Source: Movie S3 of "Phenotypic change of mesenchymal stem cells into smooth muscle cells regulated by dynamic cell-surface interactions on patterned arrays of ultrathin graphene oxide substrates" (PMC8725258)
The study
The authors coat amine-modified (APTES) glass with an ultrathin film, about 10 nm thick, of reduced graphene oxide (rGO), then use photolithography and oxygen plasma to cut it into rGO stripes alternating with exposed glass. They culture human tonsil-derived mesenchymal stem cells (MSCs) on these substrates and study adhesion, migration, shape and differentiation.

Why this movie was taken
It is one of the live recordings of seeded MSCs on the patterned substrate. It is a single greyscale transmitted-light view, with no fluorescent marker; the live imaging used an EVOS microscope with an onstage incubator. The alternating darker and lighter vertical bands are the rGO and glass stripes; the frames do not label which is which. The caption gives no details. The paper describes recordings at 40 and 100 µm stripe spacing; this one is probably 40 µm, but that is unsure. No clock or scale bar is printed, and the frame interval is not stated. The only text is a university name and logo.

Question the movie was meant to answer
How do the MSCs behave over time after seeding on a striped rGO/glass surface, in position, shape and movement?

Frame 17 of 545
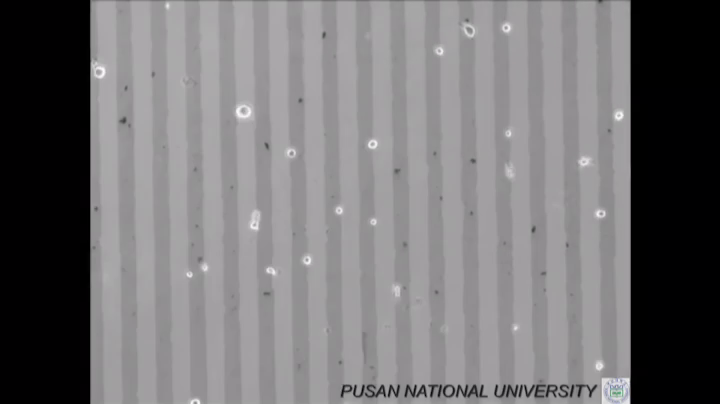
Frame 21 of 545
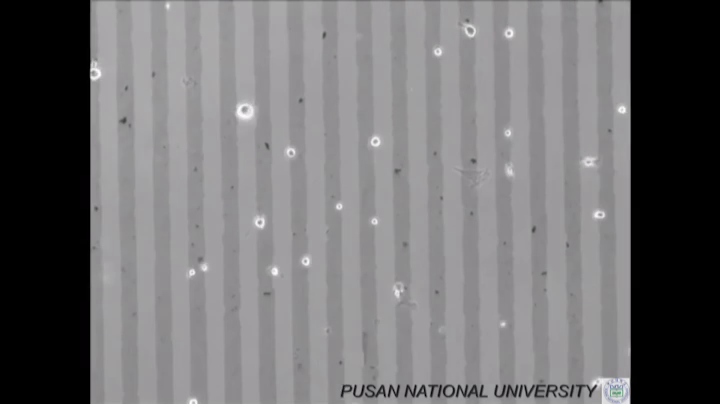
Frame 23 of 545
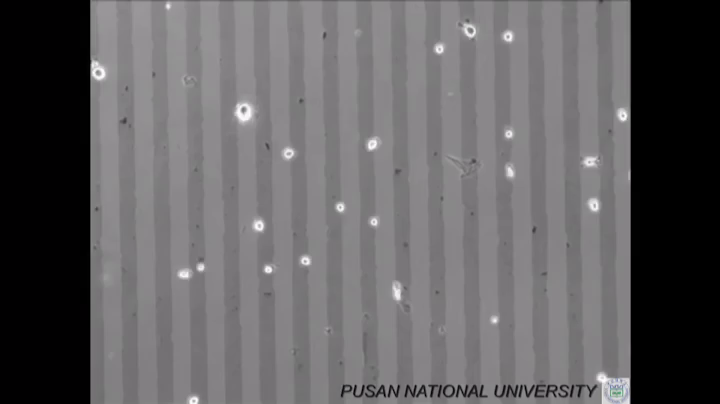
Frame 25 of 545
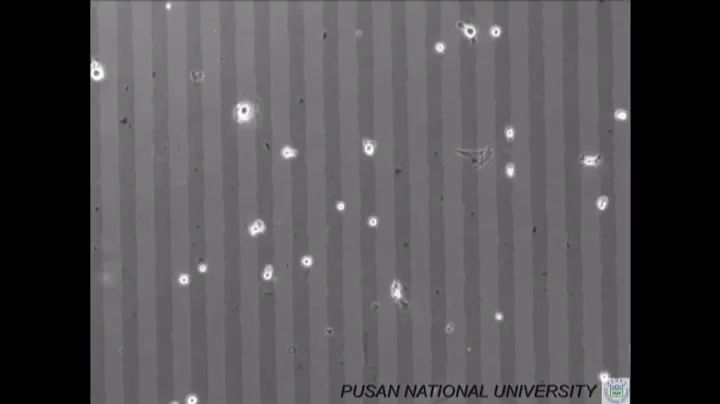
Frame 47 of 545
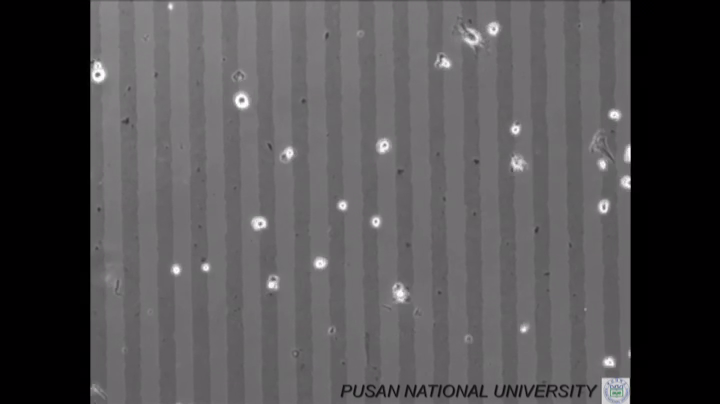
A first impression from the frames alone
A flat cell crawls freely across stripes before the other cells align. Frames show one thin, low-contrast cell crossing more than three stripe pairs and passing a round cell while most neighbours are still round. Later cells mostly stay on lighter bands. Inference: the pattern may not guide cells until a protein or cell-made matrix layer builds up, or this cell may be a different type. Tonsil isolates can contain other motile cells, but no marker shows that here.

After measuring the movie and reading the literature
One fast flat cell ignores the stripes
Shortly after stem cells were seeded on a striped surface that later lines them up, one thin, fast cell crawled across about four stripe pairs; it was a single case, and the recording cannot show what kind of cell it was or why the stripes did not steer it.

The observation holds, for one cell. From frame 19 a thin, fan-shaped cell is seen right of centre; it moves rightward between two round cells, meets a fringed cell, and leaves at the edge around frames 62-79. Between frames 23 and 49-53 its centre moves about 150 px, or 4.4 stripe repeats. Its outline covers glass and rGO roughly in proportion to their areas, 0.57 against 0.54. Its long axis lies across the stripes in frames 23-40 but swings towards them at frames 49-53, near the field edge. One link, frames 34 to 38, relies on there being no second candidate.

The movie can be calibrated. Fig. 2c was cropped from it: frames 188, 206, 326, 401 and 488 match the five panels. That labels dark bands rGO and light bands glass, confirms 40 µm spacing, and makes three file frames equal ten printed units. The legend says min and s; spreading rates make h and min more believable (inference). On that reading the cell runs near 200 µm per hour, while the roughly 23 bright cells and objects linked per step move a median of about 4 µm per ten minutes.

What the movie cannot settle is the cause: there is no marker, no pre-conditioned surface and no second early recording. Bright cells sit at chance on the stripes early and move onto glass later, 0.55 to 1.0. That fits a surface that matures, or ordinary sorting on a constant one. One MSC close by spreads along a glass band at frames 79-85, just as the crawler is leaving, still oblique over rGO; but the main crossing was 10 or more image steps earlier, and that MSC rounds up again by frame 91. I lean, at about even odds, to something specific to this cell. At 80-90 µm long it is large for a leukocyte, and the tonsil study opened found monocytic contaminants in early cultures but none by passage 2.

Crossing is not exclusive to it. The paper found no adhesion difference between plain glass and plain rGO, spread cells reach across rGO at two places late in this movie, and an oblique cell lies across bands in Movie S2, where no fast crawler is seen. So the stripes look like a preference, not a wall.

The passages read say motile cells resided only on glass; this cell is an exception they do not mention, though Fig. S11 could not be displayed. Cheapest next step: track early flat cells in the original recordings, then stain for CD45 and CD90.

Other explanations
1. Both surfaces are adhesive and rGO is only less preferred, so an early, polarised, uncrowded MSC can run across: about 25%. For: the paper reports no significant adhesion or proliferation difference on plain glass and plain rGO; spread cells reach across dark stripes at two places in frames 460-545; oblique cell in Movie S2. Against: speed far above other cells here.
2. Pattern not yet effective until serum protein or cell-made matrix is laid down: about 20%. For: bright-cell centres are at chance early (0.55) and sort to 1.0. Against: gradual sorting of rounded cells on a constant surface would give the same curve, and an MSC follows a band by frames 79-85. Not excluded: conditioning between frames 49 and 79 would fit.
3. Drifting cell or debris: under 5%. It changes shape, pauses (frames 29-31) and moves against static debris.
4. Two cells joined in error at frames 34-38: under 10%, overlapping with the others; even then each fragment crosses stripe edges.
Other crossers, not counted as repeats: a small ring-like cell moves from about x 185 to 243 in frames 19-64; a tadpole-shaped bright object of near-constant shape crosses about three repeats in frames 47-109 and may be debris.

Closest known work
PMC2575631 (opened, passages): nearest opened paper. Palatine tonsil progenitor cultures hold round monocytic contaminants and small epithelioid cells at first; monocytic cells undetected by passage 2. Same tissue kind; supports that other cell types can be present early and counts against them after passage 2. No patterns or motility. What is left as new: one live stripe-crossing track on rGO/glass.
PMC7357833 (abstract opening only): contact guidance on fibronectin lines as gap avoidance. Same kind of guidance; different surface; no unguided crawler in what I read.
PMC7377449 (abstract opening only): Dictyostelium, whose adhesion lacks focal adhesions, nearly confined to glass between PEG-gel stripes. Different cell and surface; it warns that amoeboid motility alone does not guarantee crossing.
PMC8725258 (source, passages): reports guidance, not this exception.

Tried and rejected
Crawler mask failed at frame 19, so tracking starts at frame 23. Spread-cell glass fraction in the first block (0.81, frames 1-28) is distrusted because of the brightness change at frames 23-25. Counting every changed image as a time point gave 201; rejected because small changes recur every 30 frames, and one image per 3 frames fits Fig. 2c better by eye. First registration script returned nothing. Tadpole-shaped object not accepted as a second crawler. First draft said an aligned MSC left little time for surface conditioning; withdrawn, since 10 or more image steps separate the main crossing from that alignment. Five searches gave no report of this event.

